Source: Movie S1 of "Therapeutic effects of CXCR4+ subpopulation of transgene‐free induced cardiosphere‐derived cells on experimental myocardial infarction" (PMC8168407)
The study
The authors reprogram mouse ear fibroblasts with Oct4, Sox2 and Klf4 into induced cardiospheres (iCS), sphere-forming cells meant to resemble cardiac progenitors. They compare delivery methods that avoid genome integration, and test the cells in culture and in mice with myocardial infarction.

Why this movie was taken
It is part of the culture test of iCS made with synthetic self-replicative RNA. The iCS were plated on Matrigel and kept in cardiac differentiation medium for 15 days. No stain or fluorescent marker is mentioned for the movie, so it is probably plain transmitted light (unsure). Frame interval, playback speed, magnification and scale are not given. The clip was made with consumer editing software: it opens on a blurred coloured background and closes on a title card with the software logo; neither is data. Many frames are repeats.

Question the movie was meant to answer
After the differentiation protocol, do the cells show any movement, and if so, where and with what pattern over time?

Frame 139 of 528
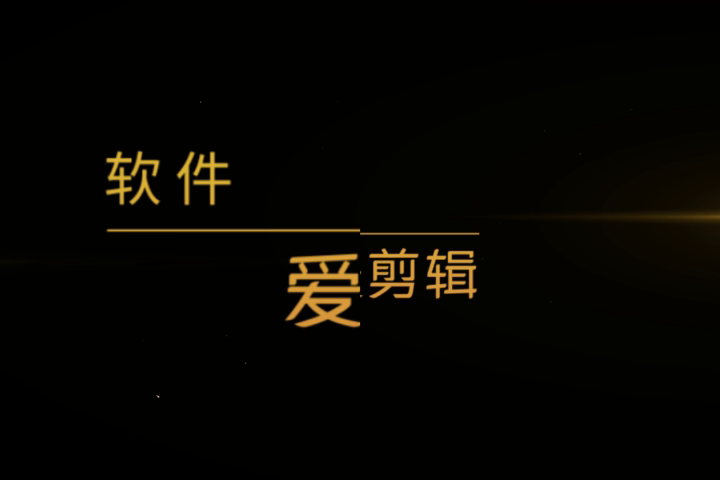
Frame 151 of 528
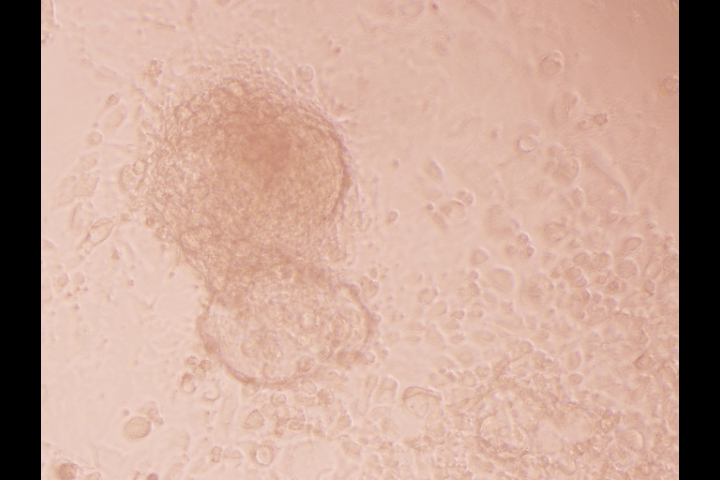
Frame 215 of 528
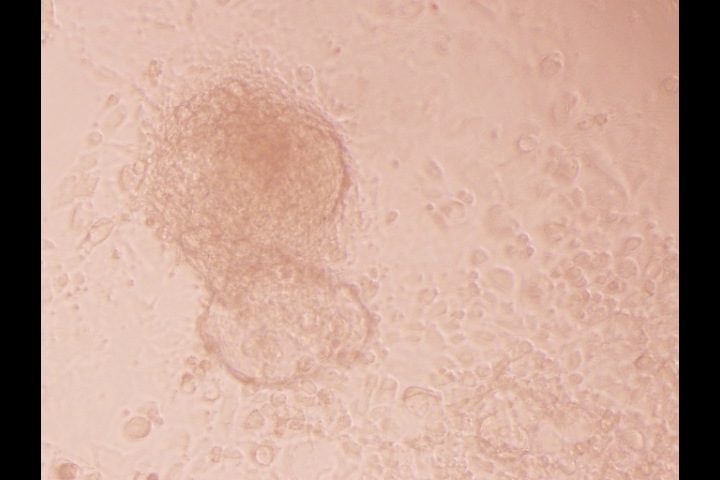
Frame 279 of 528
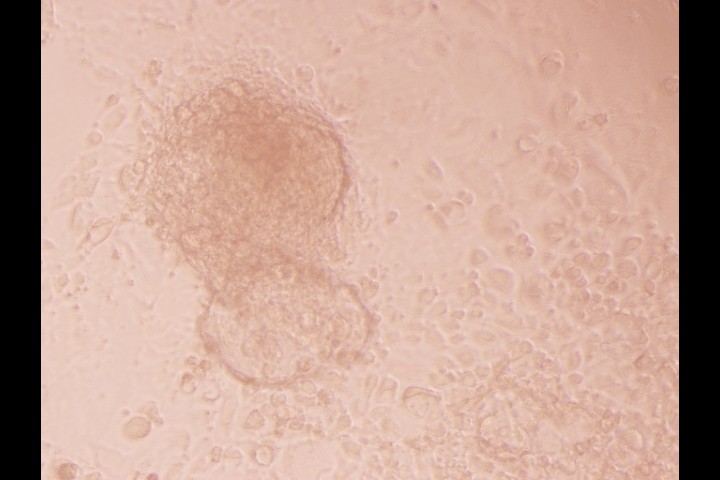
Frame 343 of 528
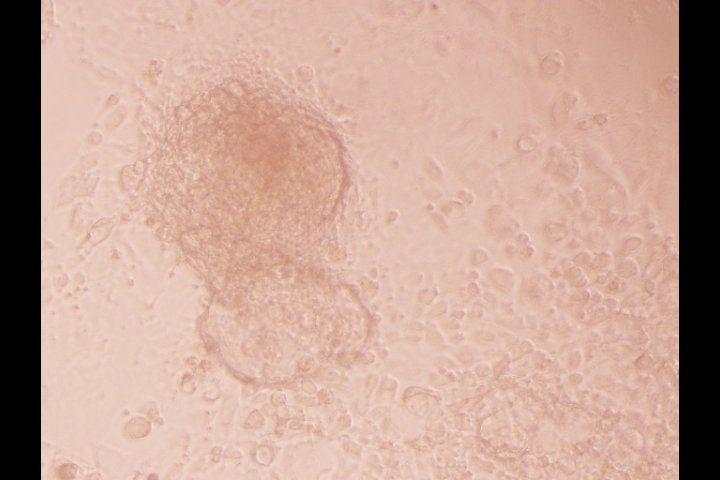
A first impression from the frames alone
The beat has a repeatable internal order, with the centre peaking late. Seen (tracked in the notes for the first three beats): neck, lobe and outer rim reach their inward limit first, while the cluster's centre keeps sliding toward the far rim as the lobe already relaxes. The same order in beats of differing spacing suggests a fixed property of the tissue. Inference: excitation could begin near the neck or outgrowth side and cross a poorly coupled cluster, or all cells could fire together while stiff and soft regions respond at different speeds. The lag is only a few frames, and video compression can delay updates in low-texture areas such as the dense centre.

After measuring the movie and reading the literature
Beating cluster tightens together but relaxes in order
In one filmed cluster of reprogrammed mouse heart-like cells, all three beats (3 of 3) begin at nearly the same time on both sides, but the left side lets go before the right and upper side, so the middle is still sliding right after the outline has begun to relax.

This rests on one cluster and three beats. No calcium, voltage or pacing data exist for it, so cause is untested.

The cluster is a dense dome joined by a neck to a clearer lobe. In 3 of 3 beats, neck, lobe and rim reach half of their inward movement at 7.8-8.1 file frames, while the centre does so at 10.5-10.6. Block matching agrees. The beats are separate recordings. A synthetic beat in which everything moves in phase shows no such lag after compression, unless compression is so coarse that tracking fails. The first reader's observation is therefore real, with one correction: the far smooth rim moves with the neck; only the interior is late.

A late centre need not contract late. A point in the middle is pulled from both sides and moves when the pulls become unequal. Measured as shortening, left and right reach 20% within 0.14-0.16 frame of each other, half-rise within 0.4, but half-fall is 1.8-1.9 frames later on the right. The right side is described better as a broadened copy of the left (x1.33, residual 0.057) than as a delayed one (residual 0.124). An artificial onset delay of 0.8 frame was recovered by the same method, so a delay of that size would have been seen in these box averages. As the left releases, tissue near the centre is stretched 0.5-0.7% past rest and slides right.

Several measurements go the other way. The segment from centre to right rim rises 1.4-1.7 frames late and fits best with broadening plus a 0.6-frame delay. One upper-right patch rises late in every beat. The overshoot is absent in a slightly shorter left segment. Tracking is weak in the dark centre and at the right edge, and a thick dome may roll out of plane.

I favour longer shortening on the right, dragging the centre, at 70%, without being able to say whether cells there contract for longer or the tissue recoils slowly. Slow excitation from the neck side is about 12%.

The paper says only that iCS form beating clusters; Figs 1-3 show no regional timing. It reports atrial-like and ventricular-like cells with about two-fold different action potential duration, a possible but unmapped source. A human cell sheet already shows synchronous contraction with relaxation starting from its centre. This is a modest new case of a known kind. Fast calcium or voltage imaging would separate delay from duration.

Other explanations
1. Slow excitation from neck side crossing the cluster: about 12%. For: left and neck segments half-rise at 7.7-8.0 against 8.2-8.5 centre-upper right and 9.4 centre-right rim; in frame 175 left is at 0.92 of peak, centre-upper right 0.63, centre-right rim 0.36. Against: pure shift is the worse fit in every right or upper segment tested; right rim moves with neck. Ordinary cardiac conduction would cross a cluster of this kind in milliseconds, below the camera interval (established knowledge, no scale), so fast conduction cannot be tested either way.
2. Passive stiffness or slow recoil on the right with equal active twitch: about 25%, included in the mechanical 70% above; not separable in transmitted light.
3. Out-of-plane roll or overlapping layers in a thick dome: about 13% as main cause. For: centre match is weak (NCC 0.7 large window, 0.5 small), strain at the dark right edge is unreliable, and only one focal plane was filmed. Against: broad coherent pattern, 3 of 3 beats.
4. Compression or tracking artefact: about 3%; controls in checks, but the true codec history is unknown.
5. Remaining unknown: about 2%. Repeated footage excluded.

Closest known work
Nearest, opened: PMC7511828 (passages). Human iPSC-cardiomyocyte sheets, 150 Hz video plus electrode array: contraction starts from multiple sites and forms a synchronous movement, relaxation starts from the geometric centre, and contraction order does not follow electrical order. Same: broadly synchronous contraction with ordered relaxation. Left as new: a mouse fibroblast-derived 3D cluster, a lopsided left-to-right release measured as shortening, a shift of the centre, and brief overshoot near it.
PMC10643565 (passages opened): optical flow of human 3D clusters; warns of overlying texture and cross-plane motion; no regional order in what I read.
PMC8828044 (first part opened): engineered strips paced from one end, electrical dyssynchrony weakens force; imposed pacing, not spontaneous.
PMC10716988 (abstract only): early shortening then rebound stretch of the early-activated wall in patients; similar signature, but there due to activation delay, which speaks for rival 1 as much as for my reading.
PMC5805275, PMC3984432 (abstracts only): video contraction methods.

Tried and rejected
Looped footage: rejected. Codec delay: rejected with in-phase synthetic beats; x264 crf 36 and MPEG-4 q 20 lost centre points and gave scattered times, so very coarse compression is not covered. Pure onset delay: worse fit than broadening in all right/upper segments, not excluded as a small part for centre-right rim. Overshoot as a property of the whole left half: rejected, absent in the segment ending at x=250. Lobe strain: 0.1-0.6%, too small or of the wrong sign to time as contraction. My earlier figure of a 0.1-0.2 frame half-rise lag was the median over pixels; box averages give 0.4, both are now stated. The injected-motion control is kinematic, so it tests detection, not mechanics. First similarity script ran out of memory. Literature searches in checks found no closer match.

